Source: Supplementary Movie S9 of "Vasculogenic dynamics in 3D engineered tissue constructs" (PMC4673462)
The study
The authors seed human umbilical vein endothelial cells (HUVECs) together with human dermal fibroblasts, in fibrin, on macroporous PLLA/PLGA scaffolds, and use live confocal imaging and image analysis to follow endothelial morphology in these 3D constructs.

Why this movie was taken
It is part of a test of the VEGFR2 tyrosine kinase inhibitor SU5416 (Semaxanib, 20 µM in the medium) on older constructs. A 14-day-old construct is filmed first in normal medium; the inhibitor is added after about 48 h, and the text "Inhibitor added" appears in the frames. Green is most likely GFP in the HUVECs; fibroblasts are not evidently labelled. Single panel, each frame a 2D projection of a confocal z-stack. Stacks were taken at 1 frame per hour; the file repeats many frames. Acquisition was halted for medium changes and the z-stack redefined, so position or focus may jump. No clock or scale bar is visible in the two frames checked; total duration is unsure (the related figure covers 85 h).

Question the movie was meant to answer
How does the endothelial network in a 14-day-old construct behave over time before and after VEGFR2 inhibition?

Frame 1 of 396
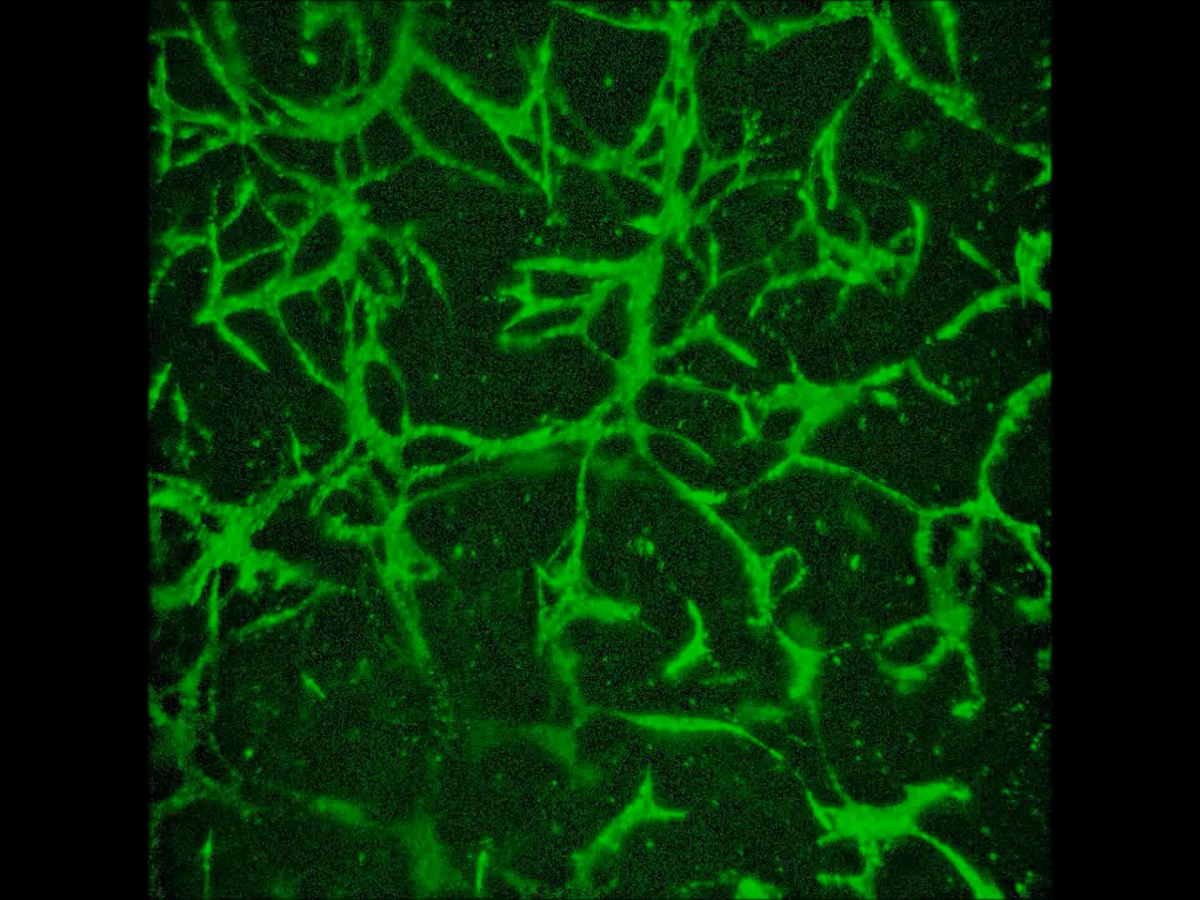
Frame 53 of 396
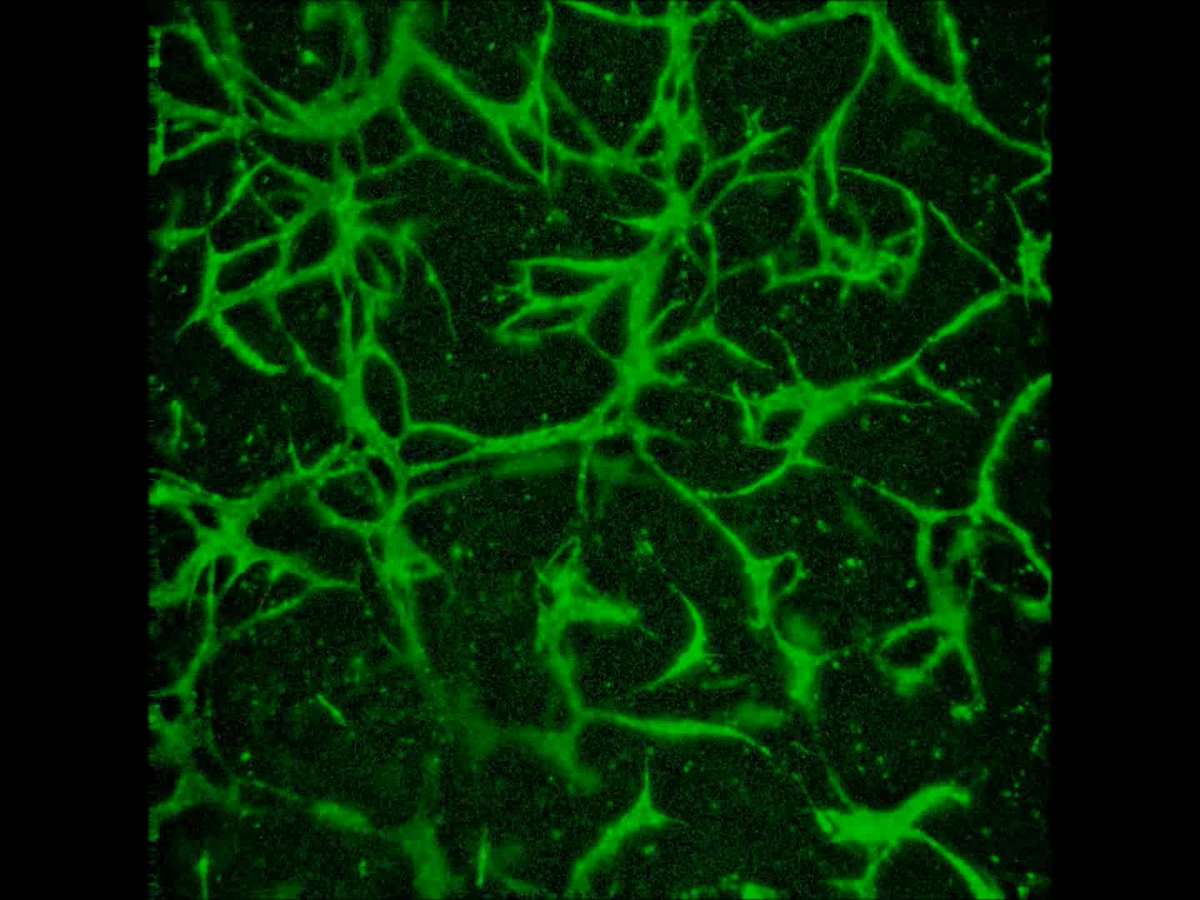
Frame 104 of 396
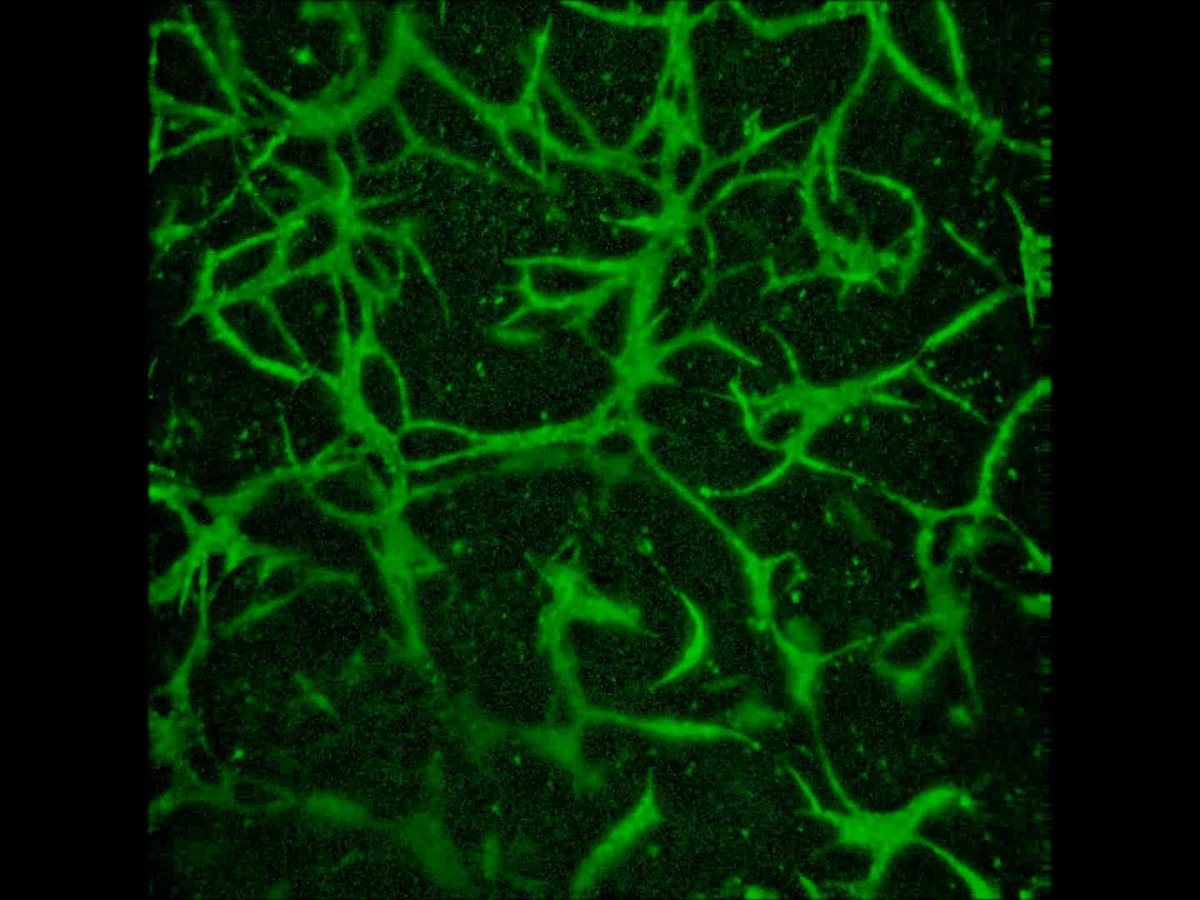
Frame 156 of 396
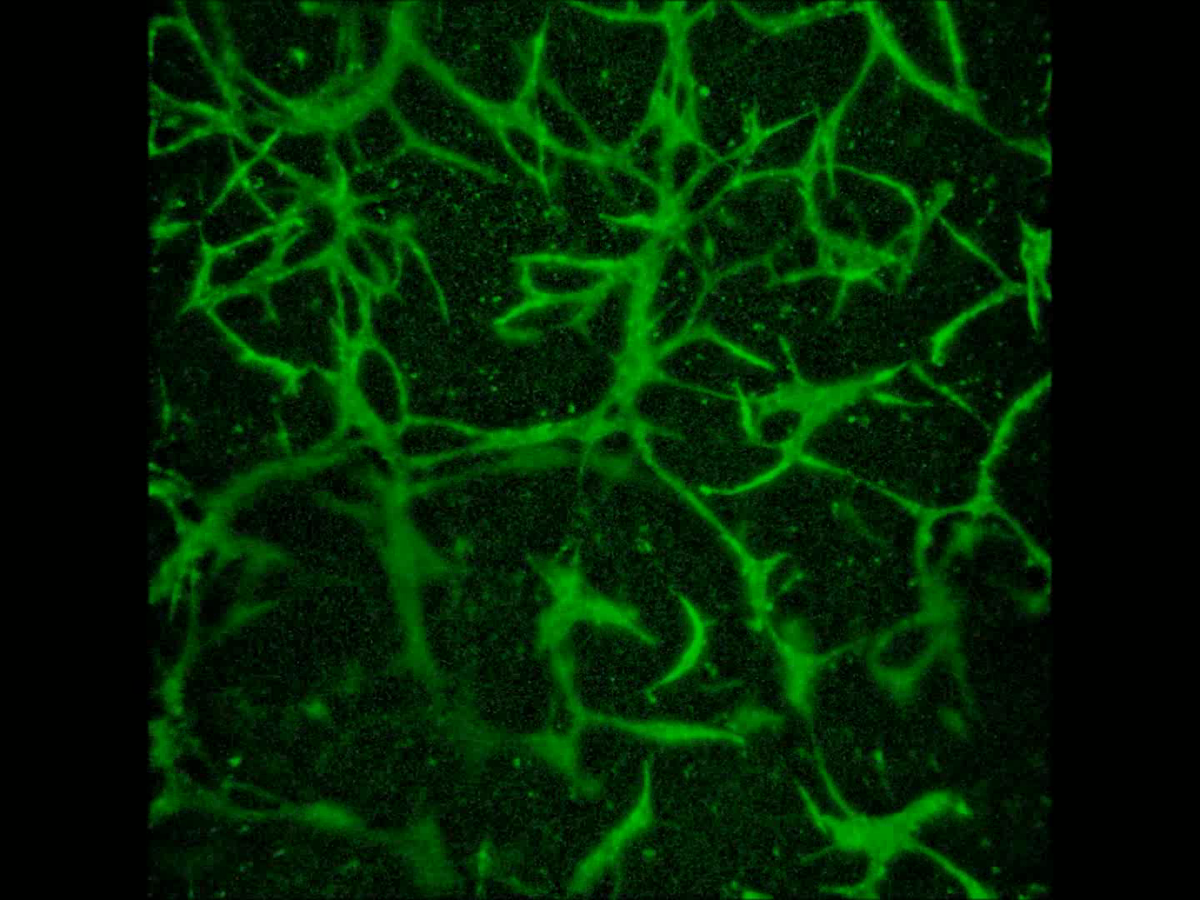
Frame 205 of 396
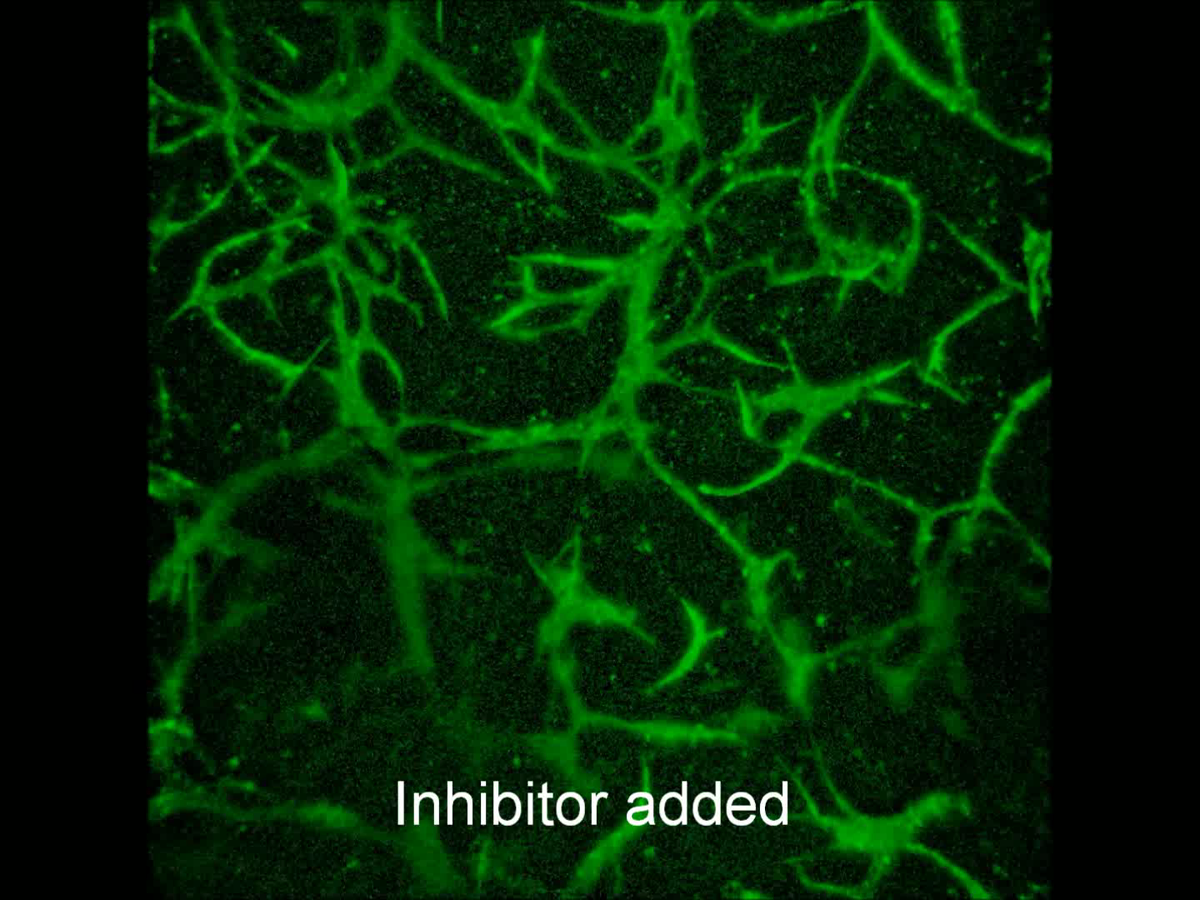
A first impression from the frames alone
A lost branch appears to be re-extended along its former path before inhibition. Seen: in frame 1 a thin branch runs from the central junction down to the cluster. It thins and breaks by about frames 53-79, and the gap is mostly open around frames 90-134, with only isolated specks along it. From about frame 145 a fine process again descends from the junction and by frames 168-190 reaches the cluster along much the same line. It withdraws around frame 205. The notes report the loss and the later withdrawal but not that the later process seems to retrace the lost branch. Established: regressing vessels can leave basement membrane sleeves that guide regrowth. Inference: a residual matrix strip, or a fibroblast lying along the gap, may act as a remembered track, so pruning in these cultures may be partly reversible without new pathfinding.

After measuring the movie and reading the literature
A lost vessel branch regrew along its path
In one two-week-old lab-grown vessel network, one thin branch pulled back, left an empty-looking gap for about twenty images, and was then replaced by a thinner process growing from the same stub along nearly the same line; this was clearly seen only once, and whether anything left in the matrix guided it is untested.

Three things this claim needs could not be tested: z-stacks, a label for matrix or fibroblasts, and a set of many breaks. What follows is one event in one movie, and its cause is unknown.

Vessel-like networks prune and sprout, and it matters whether a lost connection leaves anything behind that helps it to be rebuilt. The first reader noticed one thin branch that seemed to be lost and re-made along the same line before the VEGFR2 inhibitor was added.

The event is real. The branch runs from the central junction to an endothelial cluster below. It thins, breaks near its lower end and retracts to a small cusp, the upper part vanishing mostly between frames 65 and 69. For about 20 distinct images the upper path is as dark as its flank, while specks remain lower down. From frame 159 a process grows from the same cusp, reaching about half the former brightness by 189, as an arm of the cluster rises toward it. They come close around frames 193-197, but weak signal there leaves a true join unproven. The signal is already falling at 193, before the label appears at 196, so the withdrawal cannot simply be credited to the drug.

A depth artefact is unlikely but open. The lower field drifts out of focus one way only, and neighbouring structures hardly change when the branch goes or returns.

Over the stretch measured, the averaged new centreline stays within 1 px of the old, about 2 um, and shares a 2-3 px bend; a freer trace in the last images departs by up to 4 px. The start and target barely moved. A straight sprout leaving at a random angle averages within 2.5 px of the old line in 7-14% of draws. In the screen, 2 of 11 or 1 of 12 lost segments returned, depending on threshold, and this was the only return confirmed by eye; one strict window showed no preference for old paths at all. Guidance by leftover matrix is therefore possible for this branch but not supported as a rule.

The paper does not mention the event: it reports little remodelling before inhibition, and Fig. 5C shows the branch and then the gap without comment. Reuse of empty basement-membrane sleeves is a known, disputed idea, described as occurring in tumours after short inhibition but not in cornea after 30 days. What is new here is only a fast, drug-free, single example in culture. None of the four other movies opened shows a mature network, so repetition was not testable.

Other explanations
(1) The branch left the imaged depth and came back (about 10%). For: single projection; lower quadrants blur progressively (LL sharpness 16 to 7-8, RR 16 to 9-10); a small global shift occurs near frame 159. Against: the blurring is one-way and does not reverse at 155-163; neighbours change little across loss and return while the branch goes 120, 61, 49, 70, 86. Not excluded without z-stacks. (2) A strand too dim to see persisted and refilled (about 15%, overlaps the best reading). For: specks remain along the lower part. Against: no excess on the upper axis in the gap. (3) Fixed stub and target as the whole reason for the shared path (about 45%): see the angular test; nothing measured separates it firmly from a local cue. (4) Fibroblast or scaffold edge as guide: untested, unlabelled. (5) Repeated or spliced frames: excluded, since retraction and regrowth span distinct images. (6) Inhibitor caused the withdrawal: weak, as the fall begins one image before the label.

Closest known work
Nearest opened: PMC6863948 (passages): cornea, empty collagen IV sleeves not reused after 30 days' inhibition; it cites Mancuso and colleagues (not opened), where tumour vessels reused sleeves after 7 days. Same: regrowth after regression and the sleeve question. Differs: in vivo, perfused, treatment-driven, weeks. Left as new: one live, drug-free, roughly one-day loss and same-path regrowth in an engineered human co-culture, with no evidence on sleeves. PMC8080572 (passages): review; short regression may leave reusable sleeves. PMC3655287 (passages): rat mesentery, disconnected endothelial segments joined by pericyte/collagen IV tracks; reconnection inferred, not tracked. PMC11767722 (passages): HUVEC networks in fibrin-collagen, long time-lapse with pruning; no path reuse in the passages read. Not opened, abstract starts only: PMC8484481 (collagen fibres guide capillary regrowth in fish fin), PMC4401640 (regression as anastomosis in reverse, metastable plexus), PMC6594931 (frequent endothelial U-turns).

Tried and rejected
Low-threshold screen: 'new' segments on and off old paths were both common, but it was dominated by noise and defocus; replaced by a check. Other candidate returns cropped in a check were blurred bodies changing focus, drifting bodies or moving tips; the second hit (181,478) lies in the defocusing left margin and was not checked by eye. First trace of the gap locked onto a neighbouring structure (x about 599) and was replaced by lateral controls. The first on-axis kymograph used a maximum over +-2 px and gave 12-33 in the gap, which is biased upward by noise; lateral controls removed it. The wide-search front tracker was unreliable and not used. The angular test used 2.5 px although its printed label says 3 px. A null for curved sprouts and a comparison with many new sprouts were not run. Searches cover openly licensed titles and abstracts only and found no same-path re-extension in such cultures.

